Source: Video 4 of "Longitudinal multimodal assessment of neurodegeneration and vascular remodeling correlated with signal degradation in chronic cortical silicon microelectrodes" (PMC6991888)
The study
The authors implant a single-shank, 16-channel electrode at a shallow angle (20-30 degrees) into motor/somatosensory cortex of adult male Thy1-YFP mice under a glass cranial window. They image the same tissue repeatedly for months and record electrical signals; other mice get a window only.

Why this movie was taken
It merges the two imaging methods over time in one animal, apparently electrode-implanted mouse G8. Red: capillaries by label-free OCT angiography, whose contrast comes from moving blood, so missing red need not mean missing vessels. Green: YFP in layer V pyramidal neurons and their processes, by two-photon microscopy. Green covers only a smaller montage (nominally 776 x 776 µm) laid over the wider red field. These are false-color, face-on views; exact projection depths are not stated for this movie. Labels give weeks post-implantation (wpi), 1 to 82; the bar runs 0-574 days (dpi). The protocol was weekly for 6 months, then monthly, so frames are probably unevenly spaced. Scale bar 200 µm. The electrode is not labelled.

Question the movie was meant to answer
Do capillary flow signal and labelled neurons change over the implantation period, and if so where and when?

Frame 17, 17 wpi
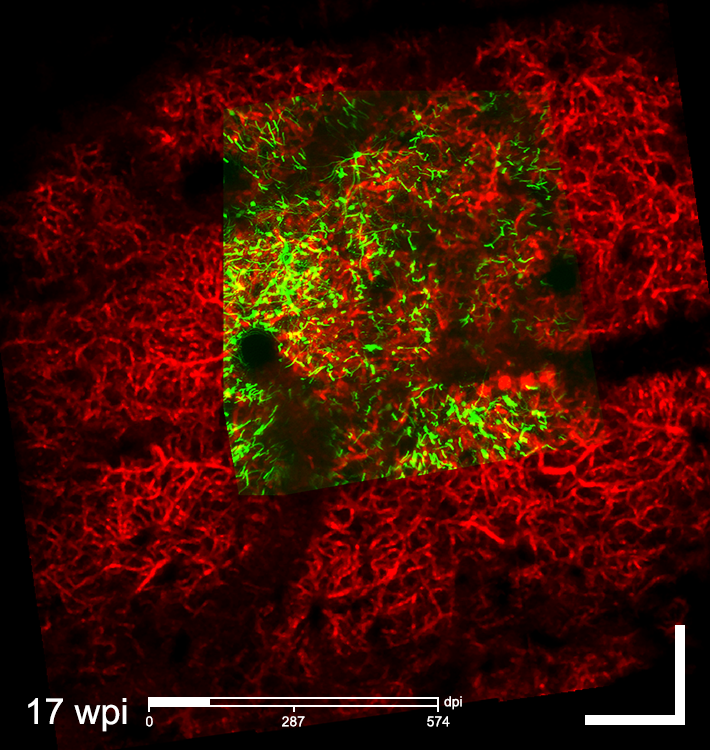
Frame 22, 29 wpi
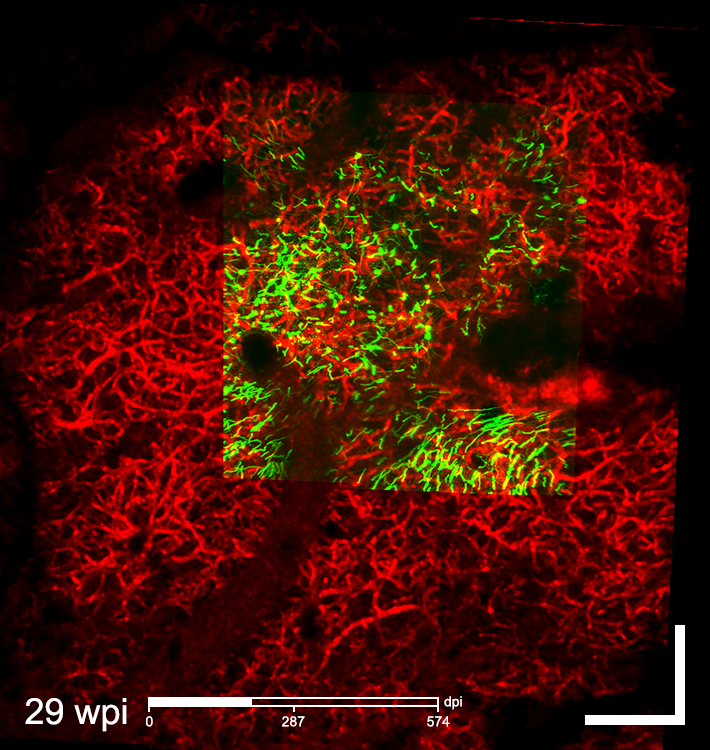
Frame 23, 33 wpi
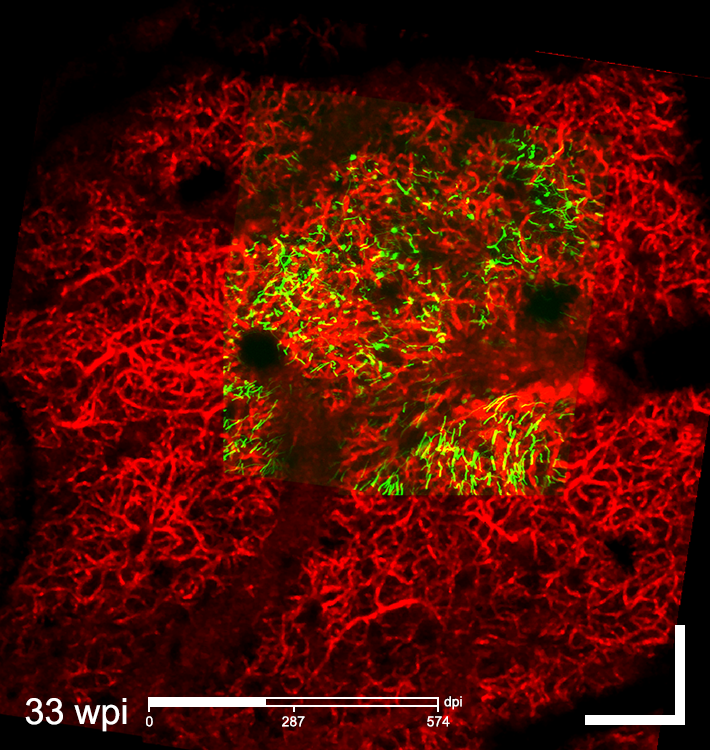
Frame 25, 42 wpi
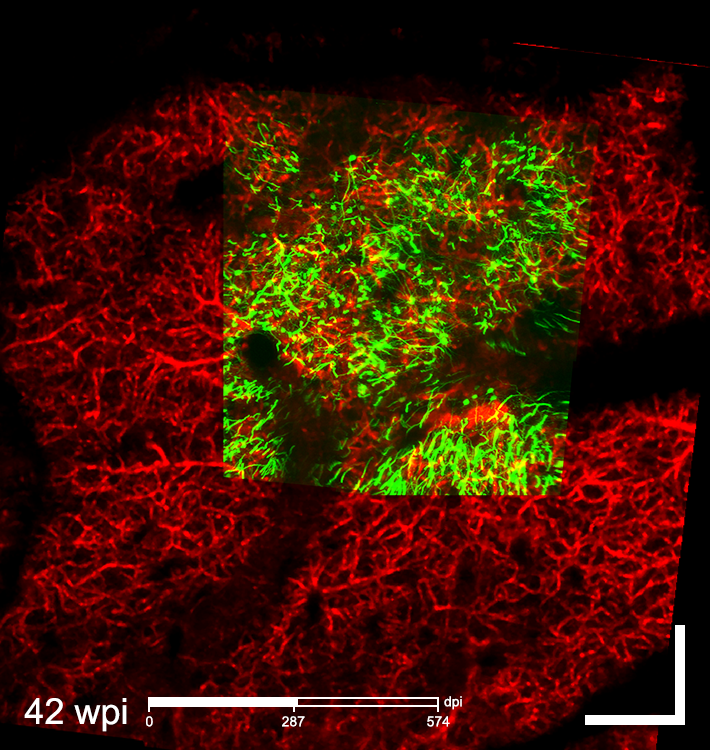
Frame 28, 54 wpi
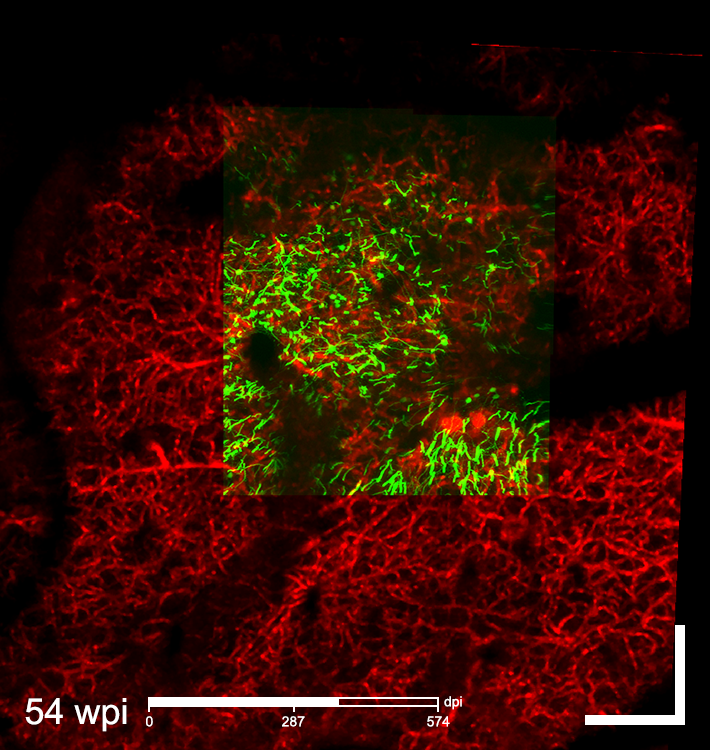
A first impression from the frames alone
Dendrites near the shank become long and parallel between two sessions, after months of slow drift. Seen: short tangled YFP segments up to 25 wpi become nearly parallel segments of about 40 µm at 29 wpi, while neurites in the middle of the montage keep their pattern. Established: adult apical dendrites do not regrow in unison over weeks. Inference: strain built up by drift may be released abruptly, for example by a slip of scar or tissue along the shank, tilting ascending dendrites into the plane. Mechanical yielding seven months after implantation would differ from a gradual foreign-body response.

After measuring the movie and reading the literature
Sudden swelling beside a brain electrode combs dendrites
In one mouse, about seven months after an electrode was implanted, a patch beside it swelled and lost its blood-flow signal between two sessions, and the nearby nerve-cell branches took on a parallel layout that lasted for months after the swelling eased.

What cannot be tested comes first. Whether the same dendrites bent, or other stretches came into the imaged slab, needs the three-dimensional stacks, which are not public. The lesion's nature is also unseen. This is one event in one mouse.

What is seen is clear. Until 25 weeks the YFP processes south of the shank keep a short, tangled pattern. Between 25 and 29 weeks, 15 of 15 small areas there lose their match with the previous session, against 0 of 35 in mid-montage; none of the 15 broke in any of the 16 earlier steps measured. Median bright segments lengthen from about 18-19 µm to 29 and then 35 µm, and they fan out from nearly along the shank to steeper angles farther away. The old pattern is not recovered at any later frame tested to 62 weeks, and long segments last to about 70 weeks. Later breaks occur at 75 and 82 weeks.

The proposed cause, sudden release of strain stored by drift, is partly supported: the change is mechanical and the shank did shift about 23 µm towards these dendrites between 25 and 33 weeks. But swelling is the better immediate cause. Flow signal north of the contacts drops while a control area does not. Capillaries move outward on both sides, in 49 of 58 northern and 42 of 59 southern matched areas, then inward by 33 weeks in 49 of 51 and 80 of 80. A slip would not push both sides out.

One result went against my first reading. Tissue did not simply return: by 37 weeks the northern side had moved about 10 µm towards the shank and the near southern side about 16 µm. Retraction, tissue loss or the shank's new position may therefore hold the dendrites in their new layout; I cannot separate these.

The authors report the event. Their text notes changed apical dendrite alignment with flow drop-out and swelling in G8; Fig. S4 calls the region edematous, with outward capillary movement and partial recovery; Fig. S1 appears to show the aligned dendrites in a still and places them at 200-300 µm. Fig. S2 shows no marked tip jump then, only near 500 days. An earlier paper from the group describes displacement and flow drop-out at insertion, without dendrites.

What remains is modest: numbers, the persistence of the layout after the swelling eased, and the inward overshoot. SD006 is the same mouse, so nothing here is replicated.

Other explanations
1. Release of strain stored by drift, as a slip along or of the scar (about 13%). For: the shank shifts about 23 µm between 25 and 33 wpi and stays; the near-south tissue ends up closer to it. Against: motion is outward on both sides and then inward, with flow loss; the shift is across the shank; the authors' G8 tip plot has no marked jump near 200 dpi, its large jump is near 500 dpi. Stored strain was not measured.
2. Changed projection depth or optical tilt alone (about 10%; likely contributor). Fig. S1 shows the merged green image is a 100-µm slab at 200-300 µm, so lifting tissue could bring other stretches of dendrite into view; cell bodies appear beside the shank at 33-37 wpi. Against: 0 of 35 mid-montage patches break; the red projection breaks too near the shank (0.68 to 0.42, floor 0.36). Cannot be excluded without the stacks.
3. Registration or splice artefact (below 2%): one corner breaks 15 of 15 while mid-montage breaks 0 of 35.
4. Synchronous regrowth (below 2%): implausible in adult cortex in four weeks (established knowledge). Loss of some processes does occur but does not by itself give a fan.

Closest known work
PMC6991888 (source, passages and figures listed above opened): nearest. Same animal, date and combination of alignment change, swelling and flow loss. Left as new: only the numbers, the persistence of the layout, and the inward overshoot.
PMC7011942 (opened, passages read): tissue displacement and local flow drop-out around electrodes, but during insertion, with one drop-out resolved in 30 min; no dendrites.
PMC5688150 (opened, passages read): silicon probe under a window, astrocytes to ten weeks; notes haemorrhage and oedema after insertion; no late event or dendrites.
PMC8770436 (not opened; abstract opening only): model of micromotion strain.

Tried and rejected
My earlier reading that tissue 'largely sprang back' failed the direct 25->33 and 25->37 wpi test: it overshoots inward. Fixed-threshold segment lengths merged objects in bright frames; replaced. First capillary estimate had 3 southern matches; repeated with more. Contact centroids varied with which contacts were visible; replaced by a line fit. Red matching to frame 19 is near the floor everywhere from 42 wpi, so lasting local capillary rearrangement cannot be judged. SD003 as depth control was inconclusive by eye. Searches gave no closer paper.

